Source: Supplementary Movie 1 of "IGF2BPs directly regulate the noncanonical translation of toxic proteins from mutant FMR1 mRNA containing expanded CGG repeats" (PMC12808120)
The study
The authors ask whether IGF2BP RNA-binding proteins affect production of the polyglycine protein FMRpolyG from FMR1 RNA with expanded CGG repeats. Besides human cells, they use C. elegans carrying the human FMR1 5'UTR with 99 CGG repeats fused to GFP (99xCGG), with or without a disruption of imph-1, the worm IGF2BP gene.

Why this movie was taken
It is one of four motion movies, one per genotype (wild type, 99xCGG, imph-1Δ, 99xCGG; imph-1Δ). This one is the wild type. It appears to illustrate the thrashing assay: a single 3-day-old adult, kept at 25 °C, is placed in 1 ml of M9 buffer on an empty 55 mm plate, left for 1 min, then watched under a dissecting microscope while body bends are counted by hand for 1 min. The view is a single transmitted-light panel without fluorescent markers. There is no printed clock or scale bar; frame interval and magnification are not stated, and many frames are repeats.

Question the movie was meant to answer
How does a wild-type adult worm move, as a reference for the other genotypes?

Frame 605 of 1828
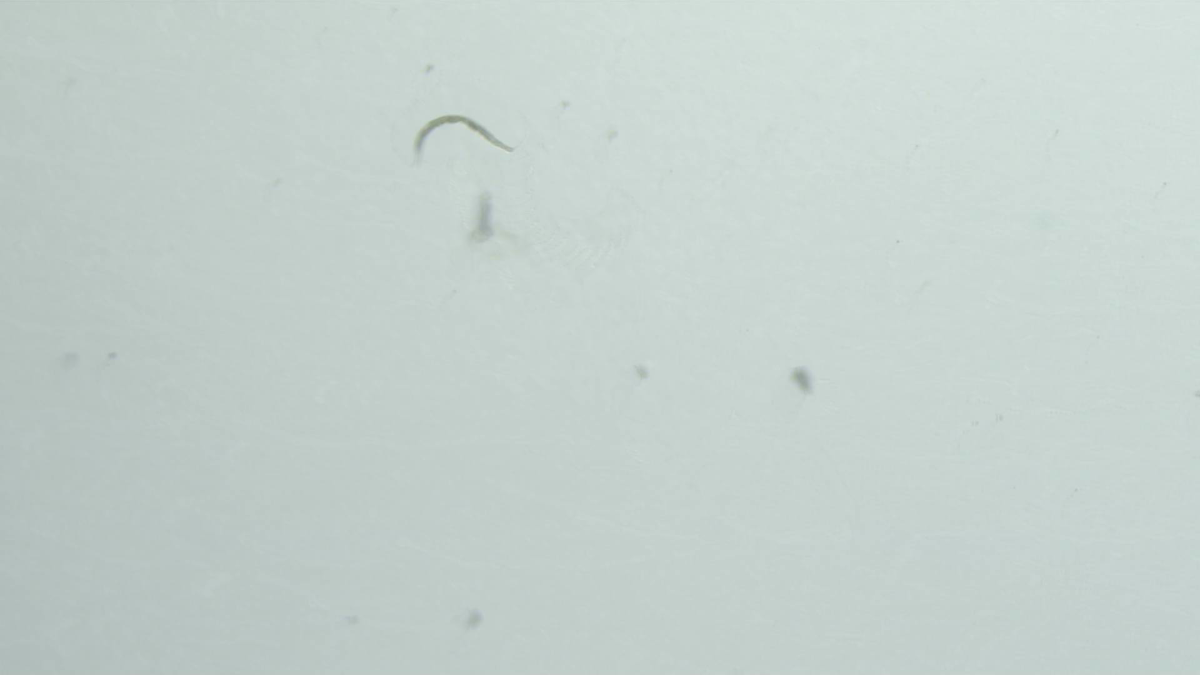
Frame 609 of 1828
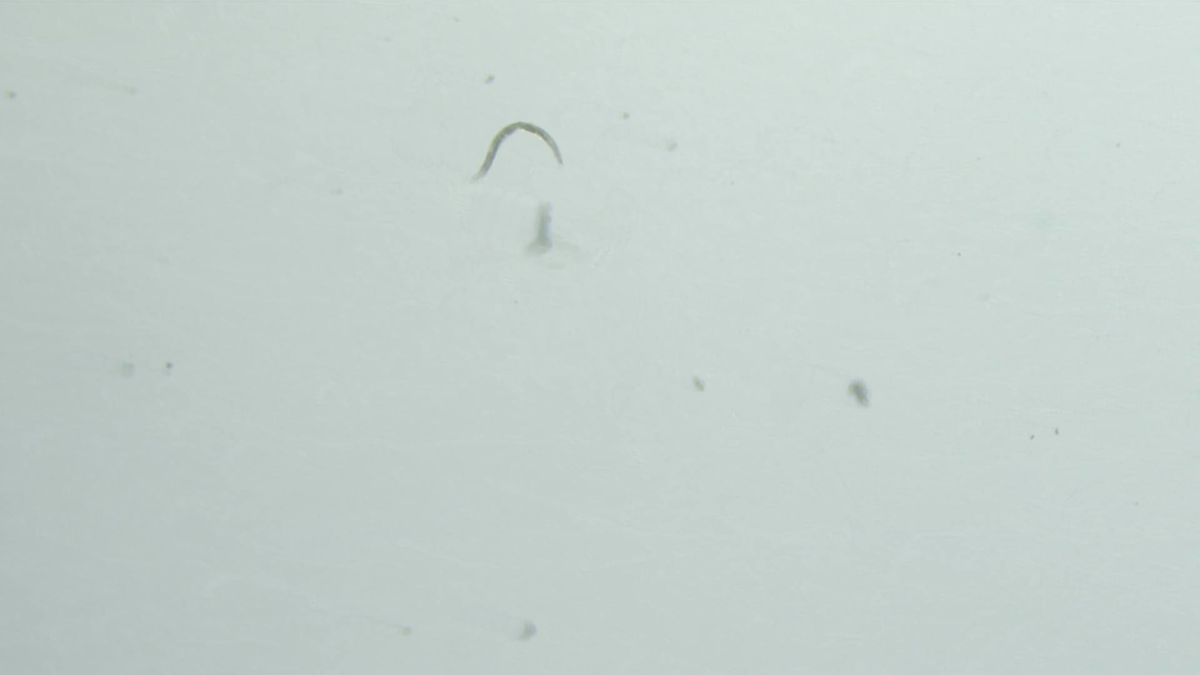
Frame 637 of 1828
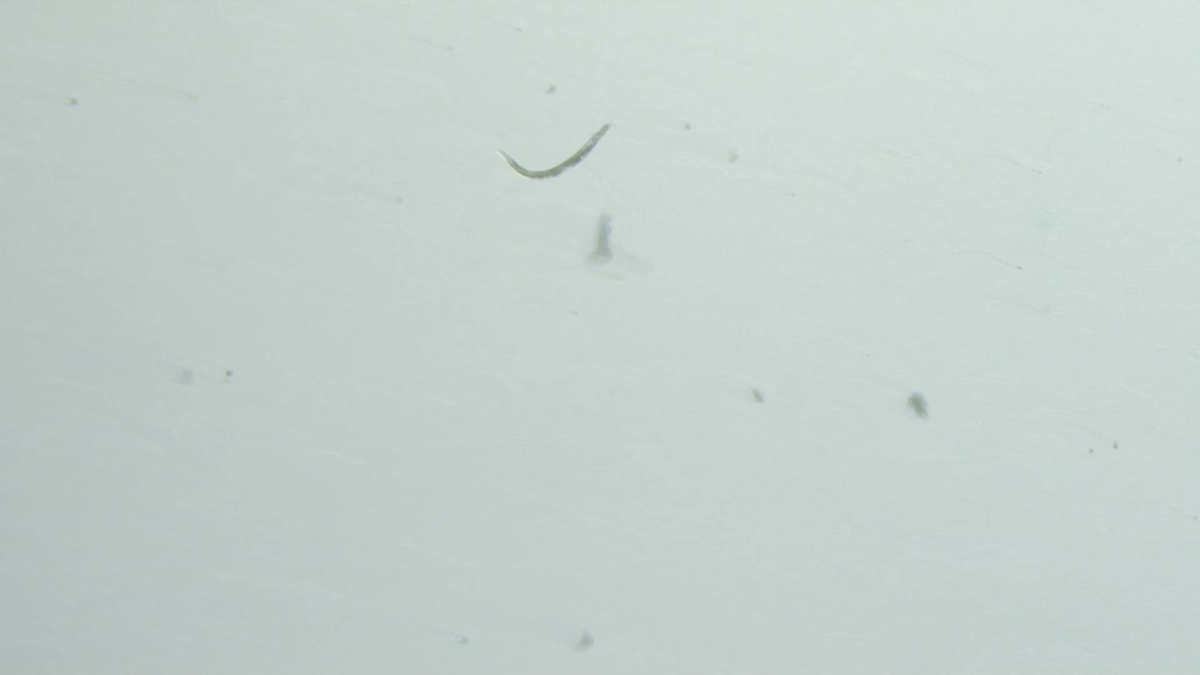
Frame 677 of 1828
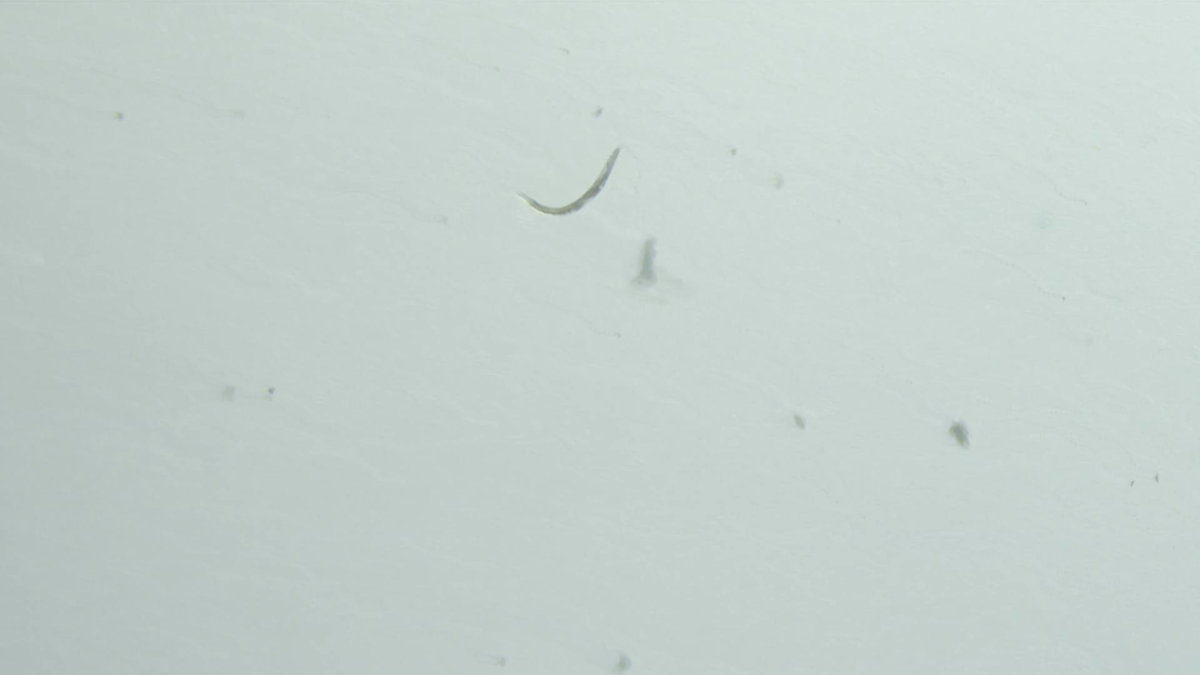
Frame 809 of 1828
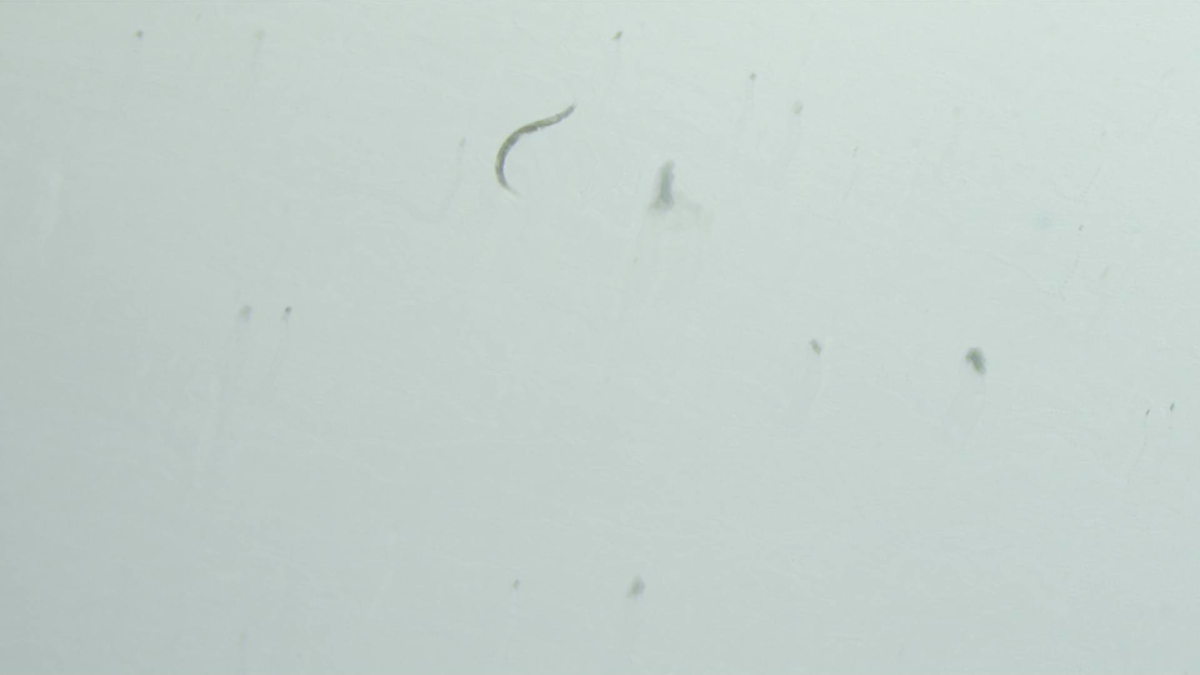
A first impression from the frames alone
Deep steering bends cost time: only the half-stroke toward the favoured side lengthens. Strokes last about 20 movie frames when the path is straight. They stretch to 22–29 frames when the left bend becomes a deep U or near-ring, then return to about 20. The earlier notes report a correlation of about 0.8 over 87 cycles, with most of the extra time in the favoured half-stroke and no time trend once depth is allowed for. Fatigue should lengthen both halves and not recover. Inference: the side switch may wait for a stretch or curvature threshold that steering raises on one side. A simpler reading is that a bigger bend at a capped bending speed takes longer; the movie does not separate the two.

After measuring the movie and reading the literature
Deep turning bends delay a worm's next stroke
In a swimming worm, unusually deep bends to one side start at about the usual speed but last longer, so that beat is delayed, while the bend to the other side does not lengthen.

First, what could not be tested: there is one wild-type movie, no clock, five samples per beat, and no recording of neurons. The timing pattern is seen; its cause is not.

A worm swimming in liquid beats from side to side about once every 21 movie frames. The first reader noticed that deep turning bends make a beat last longer, and that the extra time lies in the half toward the favoured side. I traced the midline in every available frame and measured 80 beats.

The observation holds. All 10 of the deepest left bends had left half-strokes and whole beats longer than average, while the right half was shorter than average in 8 of 10. From the shallowest to the deepest quarter, the left half grows from about 11 to 15 frames and the beat from 19.8 to 22.9. The correlation is 0.4-0.7 depending on the stretch of body measured, lower than reported, and weakens but survives without the six deepest bends. A fixed clock with a one-sided offset, sampled as coarsely, does not reproduce it. Two mutant worms show the same pattern, with coils among their deepest bends; in one, time also matters. The fourth worm barely thrashes.

Was the switch late, or the bending speed capped? The wild type favours a late switch: deep and shallow bends start at nearly the same speed, most of the added time falls before the peak, and the return covers a larger swing in nearly the usual time. The evidence is mixed. In the double mutant the return lengthens too, and on the unfavoured side deeper bends can be faster. A simple oscillator with one raised switching threshold matches the wild type with one parameter set but overshoots with another, and I chose both after seeing the data. A timed hold, or a cap acting only on entry, would look the same.

The source paper counts thrashes only; I found no stroke timing in its worm text, Fig. 7, or the supplements searched. The nearest paper I opened describes threshold switching with bending slower than straightening (PMC8560089); another describes deep turns as a curvature pulse on the body wave (PMC5030097). What remains new is a beat-by-beat, one-sided link between turn depth and half-stroke time in swimming, seen in three worms, one of them wild type. It follows readily from the known mechanism, so I call it a new case of a known kind. Full-rate tracking of many worms with known dorsal and ventral sides would settle it.

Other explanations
1. Cap on bending speed. For: favoured half rises with depth (exponent 0.69-1.11), and the double mutant's return lengthens. Against: in the wild type the return covers the same extra swing in little extra time, and the other side can bend faster when deeper. A cap on entry only cannot be told from a late switch. About 20%.
2. Timed hold, or a turn command added to the swim wave (PMC5030097). For: the mutants' longest strokes are long coils, up to 37 frames. Against: the relation survives, weaker, without the six deepest cycles. A sub-case of late switching; about 35%.
3. Stronger drive or constant bias on one side. Against: in the model both raise onset speed 1.12-1.22x without lengthening the favoured half. About 5%, resting on a hand-picked model.
4. Fatigue or time trend. Against: wild-type trend vanishes with depth removed and periods recover. In imph-1Δ time matters in its own right (-0.25 after depth is removed). <5% for the wild type.
5. Fixed clock plus offset, sampling or repeated frames. Against: simulated null, peak timing. <3%.
6. Self-contact in the ring. The wild-type near-rings stay open. In the mutants' coils contact may add time. About 5%.

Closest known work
Nearest: PMC8560089 (opened by keyword passages; eLife 2021): a relaxation oscillator that switches side when curvature plus its rate reaches a threshold; bending slower than straightening. Same: mechanism class and slow-in, fast-out shape. Differs: symmetric thresholds; no beat-by-beat link between one-sided turn depth and half-stroke duration in the passages read. That link in swimming worms is all that is left as new.
PMC5030097 (opened by passages; eLife 2016): deep turns on agar as body wave plus curvature pulse, with ventral bias. Differs: crawling; half-cycle timing not found.
PMC11057871 (opened by passages): mechanics of omega and delta turns; no half-stroke timing found.
PMC4277086 (opened by passages): muscle activation across viscosities; not turns.
PMC4854516 (opened by passages): GABA and head-bend amplitude (abstract); passages gave nothing on stroke timing.
PMC6010301, PMC3391229, PMC6325537: search abstracts only, not opened.
No paper was read whole, so an earlier report cannot be excluded.

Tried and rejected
- Zero-crossing bias: simulated and rejected; peak-to-peak check.
- Extreme cycles only: dropping the six deepest weakens the period link to 0.31-0.53 (wild type), 0.28-0.46 (imph-1Δ), 0.26-0.66 (double mutant).
- Debris frames gave false curvature and were excluded; double-mutant frames 321-430 and 1301 on excluded for tracking errors and backing.
- Clock catch-up: next period not shortened.
- Strict 'only' claim: the other half also follows its own depth (rho 0.45 wild type, 0.66-0.76 imph-1Δ), and near deep bends it tends to be shorter by 0.3-1.6 frames, partly a baseline effect.
- Double mutant: a deep bend tends to follow a longer opposite half (rho 0.48-0.55), against complete sparing; wild type and imph-1Δ show the reverse (-0.22 to -0.31).
- 99xCGG not used.
- Failed calls: 6, 13, 15, 31, rerun.

